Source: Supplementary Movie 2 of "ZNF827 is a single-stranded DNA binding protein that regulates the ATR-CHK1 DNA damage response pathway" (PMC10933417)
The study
The authors ask what ZNF827, a C2H2 zinc finger protein known from telomeres, does elsewhere in the genome of cultured human cancer cells, using DNA-binding assays, immunofluorescence, knockdown and live imaging.

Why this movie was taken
To view ZNF827 together with PCNA, the sliding clamp that anchors the replication machinery to DNA, in living U-2 OS cells. No drug or knockdown is mentioned for this movie. The supplement describes HaloTag-ZNF827 as red and PCNA chromobodies (a fluorescent PCNA-binding probe) as green. The methods, however, list an RFP-PCNA chromobody (red) and a GFP-ZNF827 (green) as well as TMRdirect-labelled HaloTag-ZNF827, so which protein is in which colour is unsure. Both are introduced by transfection, so expression may differ between cells. One two-colour panel. Imaging began 48 h after transfection, 40x objective, 37 °C, one image every 5 min according to the methods; no clock or scale bar is visible in the first and last frames.

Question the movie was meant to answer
Where are ZNF827 and PCNA in the cell over time, and how do their positions relate to each other?

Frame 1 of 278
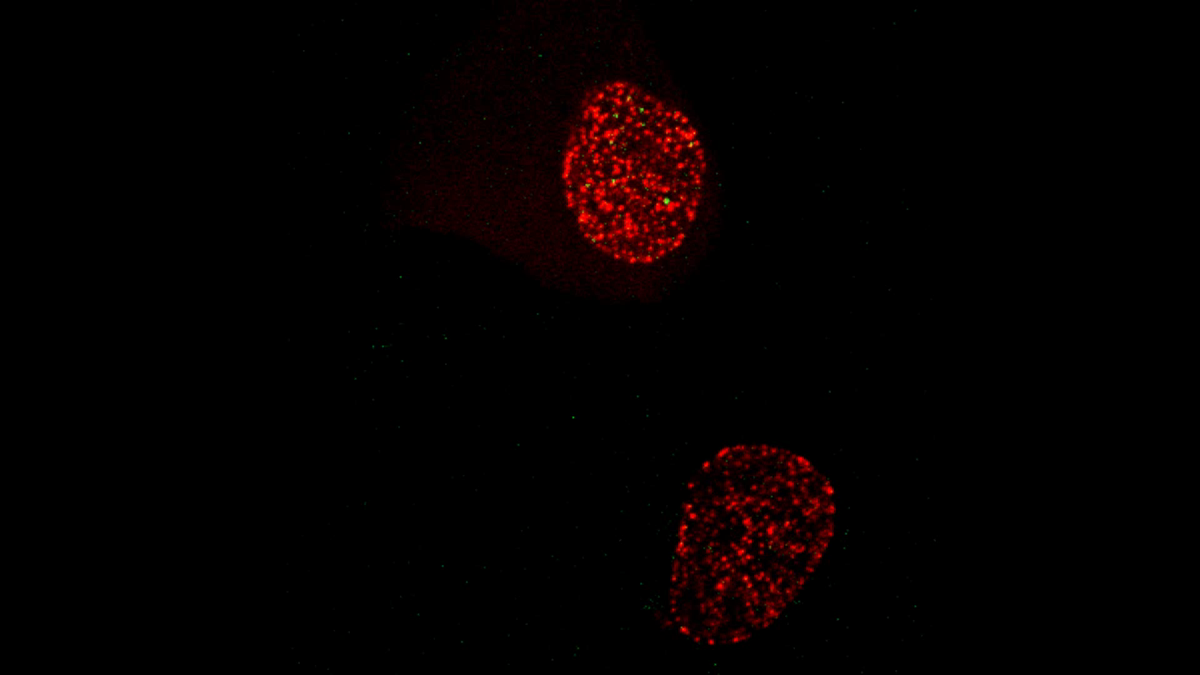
These are two U-2 OS osteosarcoma nuclei, in which DNA copying is organised in space and time. During S phase, PCNA rings encircle DNA at replication forks and hold polymerases in place. From other work, clustered forks appear as many small PCNA foci in early S phase, as foci along the nuclear and nucleolar edges in mid S phase, and as fewer, larger foci on heterochromatin late on. Outside S phase, PCNA is mostly diffuse. The movie asks whether ZNF827, a zinc finger protein known from telomeres, shares these sites and follows their changes.

Both nuclei already hold hundreds of discrete foci of the dominant marker, through the interior and along the nuclear edge. If this marker is the PCNA chromobody, both cells are replicating, perhaps in early to mid S phase, with the lower cell's edge foci hinting at the later part. The faint diffuse cytoplasmic pool in the upper cell would suit excess unbound probe. However, the supplement assigns this channel to ZNF827, so the identity, and thus the stage, stays provisional. The second marker forms only a few puncta, mainly in the upper nucleus, some apparently beside or overlapping dominant foci; similar specks outside cells make the faintest ones unreliable. Uneven transfection probably contributes to the difference between cells.

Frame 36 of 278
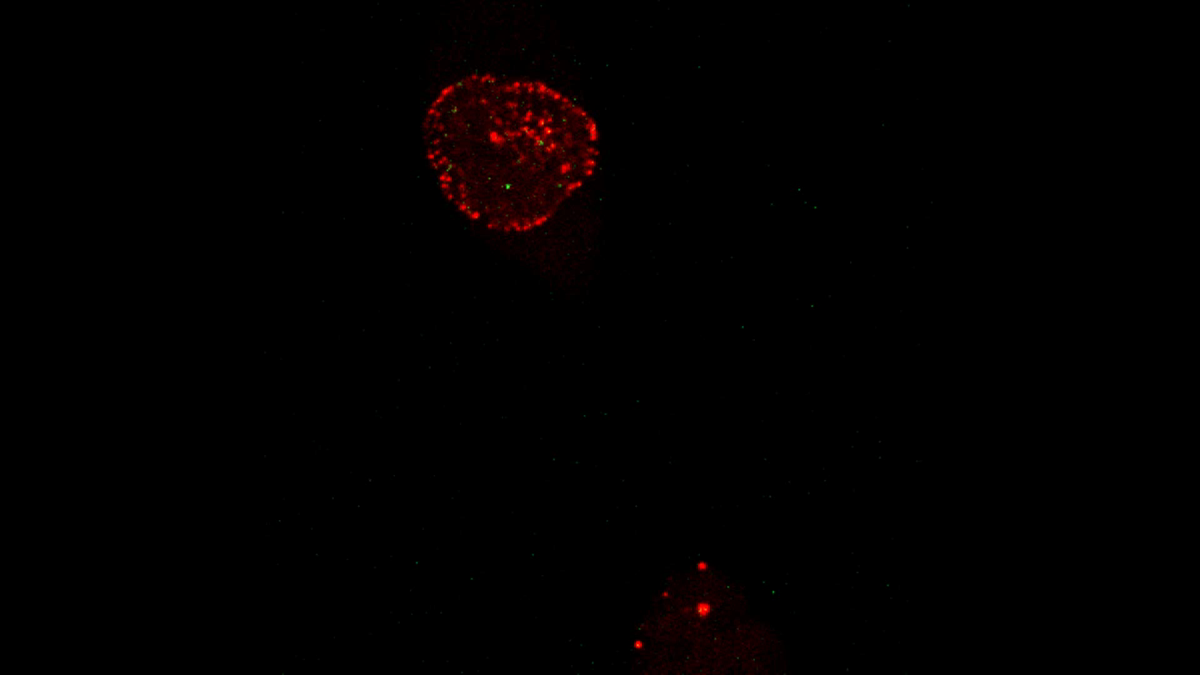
Both nuclei move through S phase over these roughly three hours, finishing some regions and shifting replication to later ones. In the upper nucleus, interior foci thin out within about half an hour, leaving a beaded rim and a few larger interior foci, as expected for mid S phase when peripheral and perinucleolar chromatin is copied. A later off-centre patch of foci may be nuclear surface or a fold caught in the optical section. The lower cell runs ahead: its foci become fewer and larger until only about four remain in the visible part, over a faint haze, suggesting late S phase with clamps unloading from finished DNA.

This sequence strongly favours the PCNA chromobody as the dominant marker, against the supplement's assignment, although a ZNF827 that tracks forks could look similar. The second marker, then probably ZNF827, stays as sparse, mostly interior puncta; some touch PCNA foci, but it does not form the rim pattern.

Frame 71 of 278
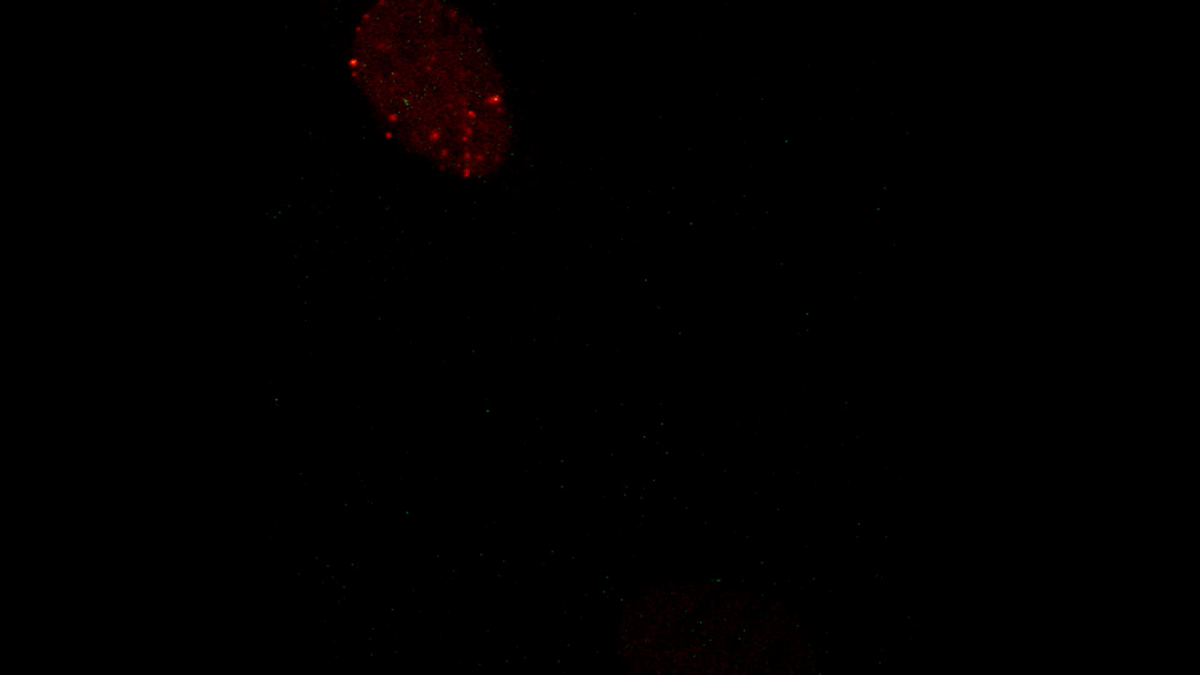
The upper nucleus moves from mid into late S phase over these roughly three hours, and the lower cell finishes replicating. In the upper nucleus the remaining interior foci mostly go first. The beaded rim still holds about 30 bright foci nearly two hours in, then thins to roughly a dozen scattered foci, a few of them large. The diffuse nuclear haze stays nearly level throughout, so clamps leaving finished peripheral chromatin do not visibly swell the free PCNA pool. A small gain could be hidden by bleaching or slow loss of probe.

The lower nucleus loses almost all its foci within about half an hour and has essentially none by an hour, only an even haze, so it has probably entered G2. Its later dimming may be drift out of focus, and it shows no sign of mitosis. Two cells passing through the same order strengthens the PCNA assignment.

The second marker, probably ZNF827, keeps a few interior puncta, several on or beside a PCNA focus, but they do not follow the rim's rise or loss. Equally bright specks outside cells limit what these puncta can tell us.

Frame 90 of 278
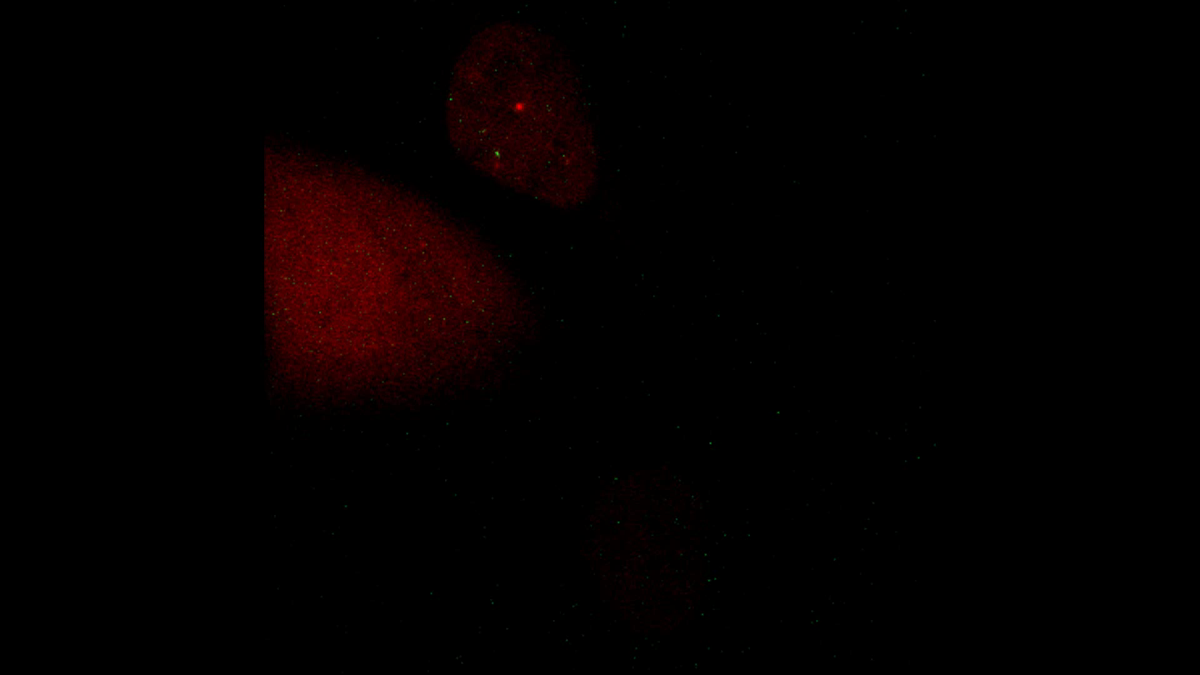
The upper nucleus is finishing S phase over these roughly 95 minutes. Most of its late PCNA foci disappear within about 50 minutes, and by the end one bright interior focus dominates an even haze broken by dark, nucleolus-like voids. That focus may be the last heterochromatin being copied. In other work, U-2 OS cells, which maintain telomeres by recombination (ALT), also recruit PCNA for telomere synthesis in G2. The lower nucleus stays faint and focus-free, consistent with G2.

The second marker, probably ZNF827, now shows a small cluster that persists from about frame 81, so it is more credible than the passing specks. It lies beside a weak PCNA spot but away from the brightest one, and it outlasts most forks, so it does not simply mark active replication. A telomere cluster is possible but untested.

A third cell gradually brightens beside the upper nucleus, broad, soft-edged and without foci. It may be rising into focus, making more probe or rounding for mitosis; no chromosomes are visible to decide.

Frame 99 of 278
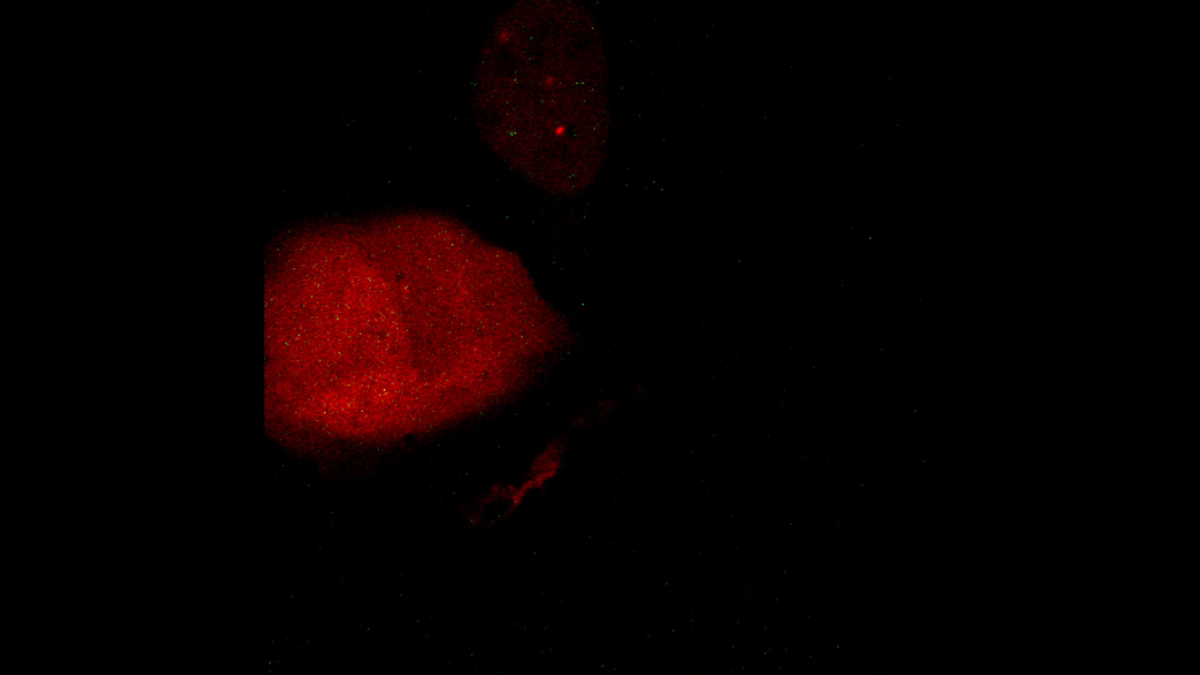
The upper nucleus is still using PCNA at a few sites, so the single focus at frame 90 was not the last. Over these 45 minutes up to four foci are visible, and by the end the formerly brightest has faded while one beside a nucleolus-like void has become the strongest. This suits final heterochromatin replication, with clamps loading and unloading at different times, or ALT telomere synthesis in G2; focus shifts may contribute.

The second marker's small cluster, probably ZNF827, remains recognisable near the nuclear edge. Its neighbouring PCNA spot brightens and then disappears, so ZNF827 can sit beside a replication site without depending on its PCNA signal.

The third cell sharpens into a broad, angular body with a brighter domain, perhaps its nucleus, and signal throughout its presumed cytoplasm, suggesting abundant unbound probe. Its shape makes mitotic rounding less likely. Folded strips appearing nearby are probably ruffling membrane, possibly its own. The lower G2-like nucleus fades from view without visible mitosis, so its fate is unknown.

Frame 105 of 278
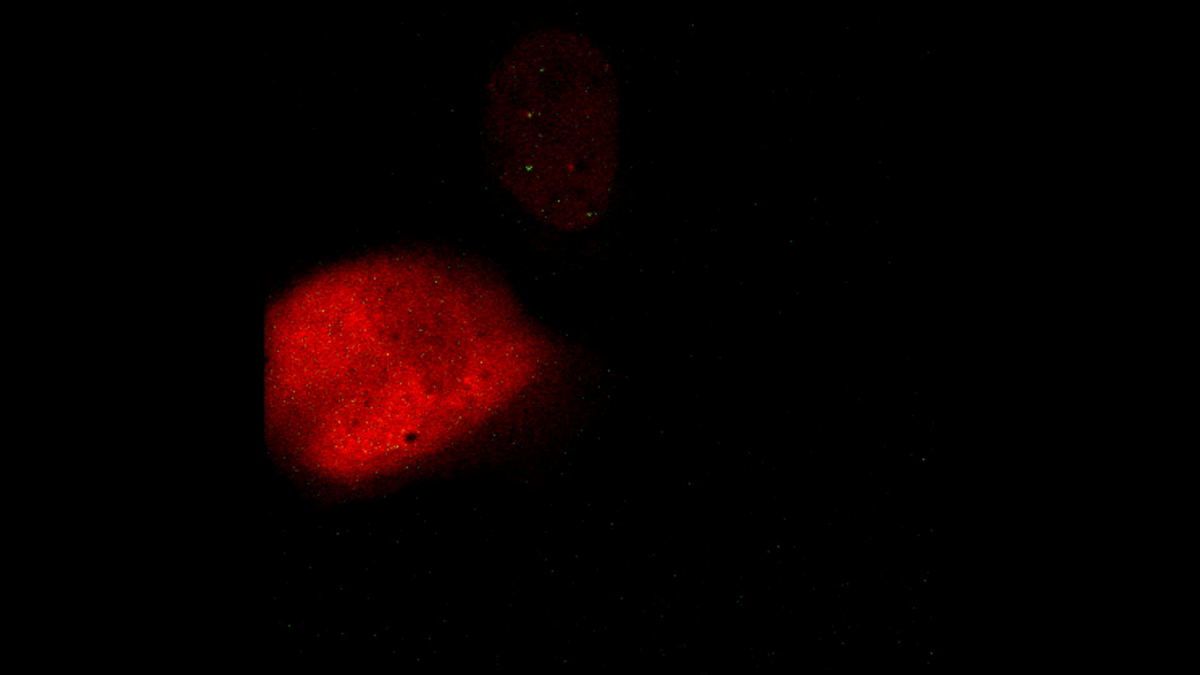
The upper nucleus appears to be unloading its last PCNA clamps. Over these 30 minutes the strong focus beside the nucleolus-like void flickers, then fades to a weak spot, and most other foci are lost, leaving an even haze. This suits the end of S phase, although focal shifts could exaggerate the flicker.

The second marker's cluster, probably ZNF827, keeps its place near the nuclear edge and sharpens as PCNA dims, again showing it does not need a detectable fork signal. A second punctum now partly overlaps a small PCNA focus that emerged about 10 to 15 minutes earlier. A shared site, perhaps a telomere, is possible, but one brief overlap cannot establish it.

The third cell becomes brighter and more compact: its angular corner softens, its pointed edge draws back, and the nearby folds, probably ruffles, disappear. It may be contracting and thickening, so early mitotic rounding deserves more weight than I gave it, but its presumed nucleus remains ill-defined and no chromosomes are visible.

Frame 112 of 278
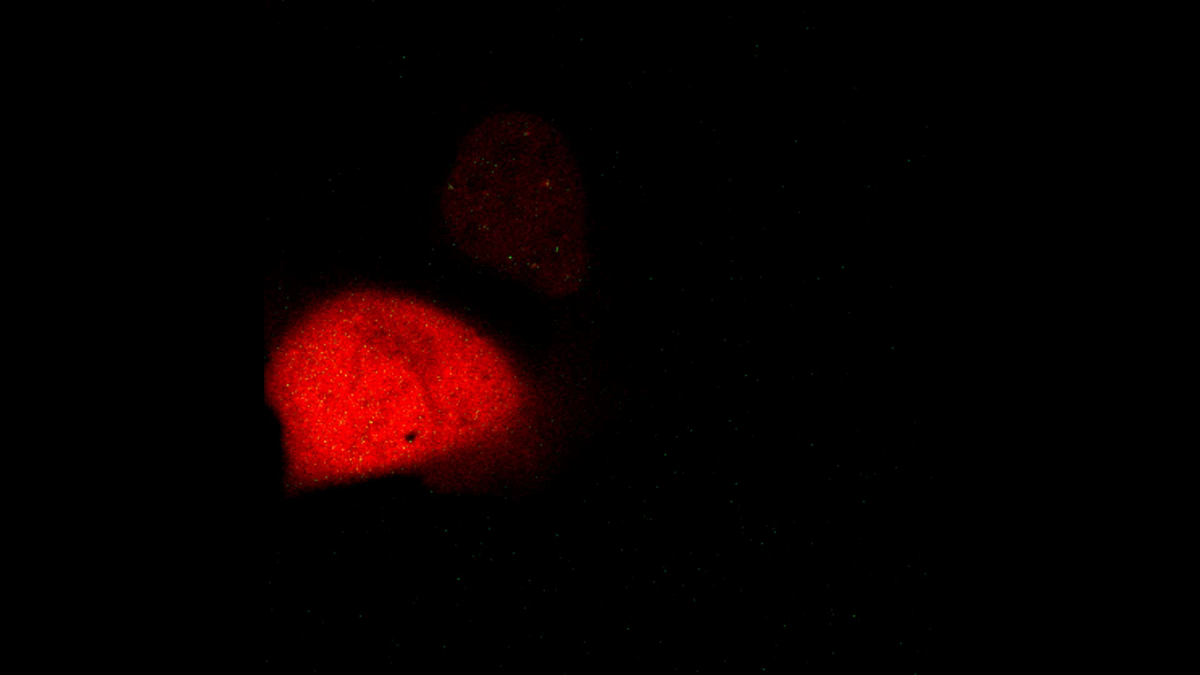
The third cell is pulling in its margins while apparently keeping an intact nucleus. Over these 35 minutes a curved border sharpens around its brighter domain, probably the nuclear envelope, beside a dimmer crescent that may be organelle-rich cytoplasm excluding the probe. A concave notch opens in one side, and the lower margin becomes straight and sharp, as when a contracting cell stays pinned at adhesions. This favours retraction over the mitotic rounding I gave more weight to; the border's later fading into rising brightness does not establish envelope breakdown. The fine specks across this cell may be noise or bleed-through, so I would not read them as ZNF827 foci.

The upper nucleus moves toward this cell, mostly in the first 10 to 20 minutes, probably carried by its own cell's migration. Its PCNA haze stays even, with only weak, changing foci, consistent with S phase ending or early G2. The probable ZNF827 cluster brightens and fades repeatedly without a matching PCNA change and is hard to identify by the end, perhaps because it leaves focus.

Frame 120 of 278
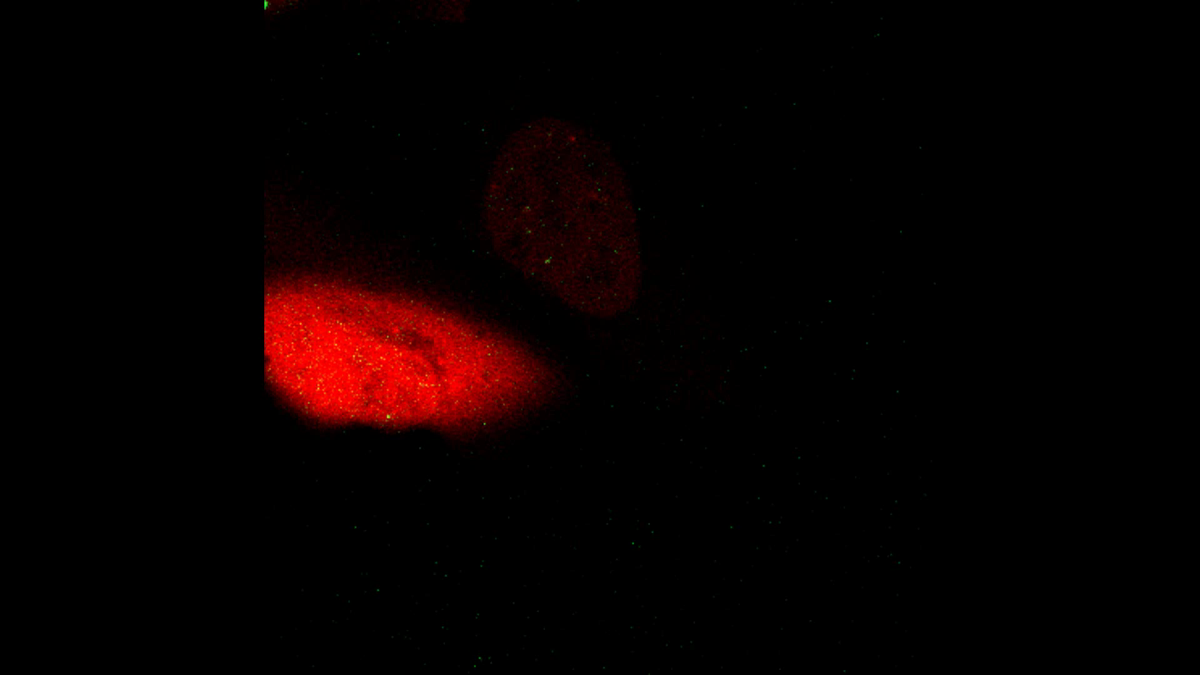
The third cell finishes pulling in one side and becomes a tapered, elongated body, which looks like migration rather than mitotic rounding. Its pinned corner disappears within about 15 minutes, as when rear adhesions fail under tension, and its lower margin then retreats while thin, faint signal appears on the opposite side, perhaps a new lamella. A dark hole stays at the same spot as the cell reshapes, then is lost when the margin reaches it, so it is probably something on the substrate rather than a vacuole. The crescent beside the presumed nucleus becomes patchy and darker, supporting an organelle-rich region that excludes the probe; no chromosomes appear.

The upper nucleus moves relative to that fixed hole, so its migration is real. Its PCNA stays even with only weak foci, still fitting late S or early G2. Probable ZNF827 puncta reappear near its edge facing the third cell over the last 15 minutes, without a matching PCNA pattern. Faint signal and one bright second-marker spot enter at the field's margin, possibly another cell.

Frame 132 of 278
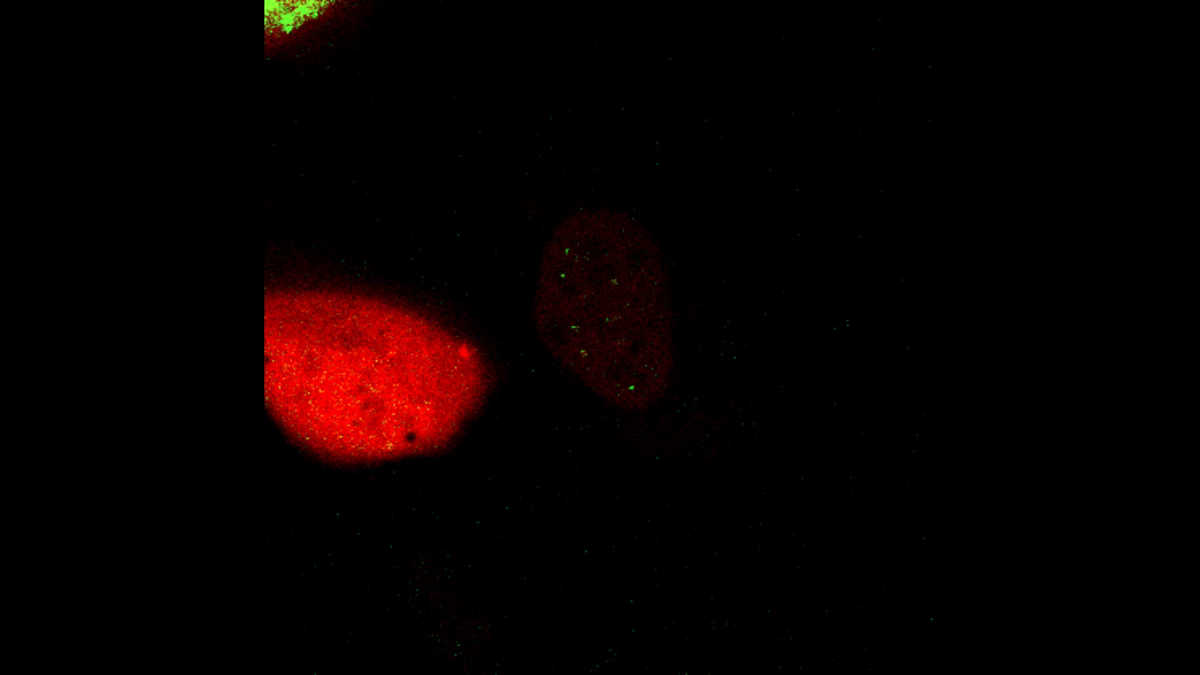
A newly arriving cell shows what the second marker looks like when abundant. Its signal, first a single spot at the margin, becomes a dense, clumpy nuclear domain within about 20 minutes, with only faint dominant marker around it. If this is ZNF827, uneven transfection probably explains why other cells show just a few puncta. The coarse clumps could also be replication foci if the supplement's labels are right, so this nucleus is worth following.

The upper nucleus keeps migrating, with its PCNA haze even and dim and no clear foci, which now favours G2. Its probable ZNF827 puncta come and go, but six or so are distinct at the end, well after obvious replication sites have gone.

The third cell does not sustain its tapered, migrating form. It spreads back over the fixed hole, confirming an object on the substrate, and then its tip withdraws after frame 126, leaving a blunter body. A bright spot follows the retreating edge, probably a membrane fold or probe aggregate rather than a replication focus.

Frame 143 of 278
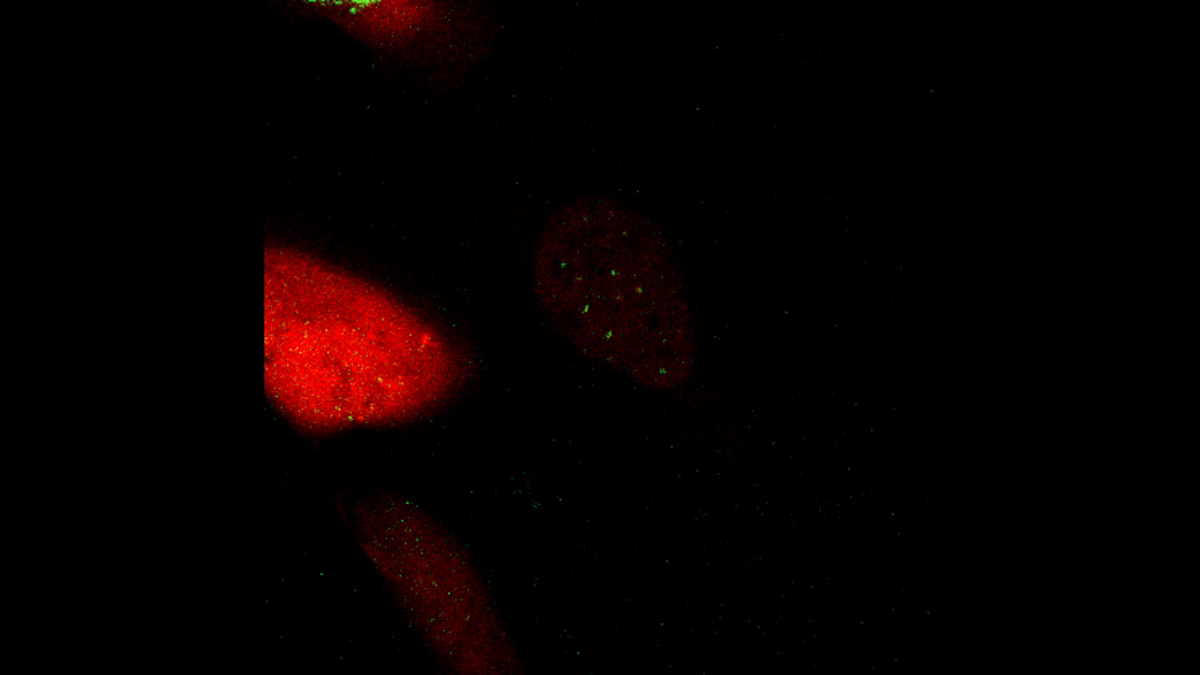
The third cell is testing a new direction and giving it up. Over the first 25 to 35 minutes it draws a lower corner out into a pointed process while the margin beside it turns concave and uncovers the substrate object. The process then withdraws, much as a protrusion with weak adhesions collapses under contraction. Its nuclear border stays visible throughout, so it is still in interphase. One or two second-marker spots recur near the lower margin, so my noise or bleed-through reading may not cover every speck there.

The upper nucleus keeps a mostly even PCNA haze, still favouring G2, while several probable ZNF827 puncta persist. A few weak PCNA spots stand out, and most of these sit on ZNF827-like puncta. About a third of the puncta carry more PCNA signal than bleed-through gives in other cells. Limited clamp loading at some of these sites, away from any S-phase pattern, is plausible.

An elongated body with diffuse dominant marker brightens below the third cell, perhaps the lost G2-like cell returning, though its identity is unproven. At the upper margin, the dense second-marker clumps leave and partly return beside a bright dominant-marker region. This could be cytoplasm or another cell, so my nuclear assignment of the clumps was too firm.

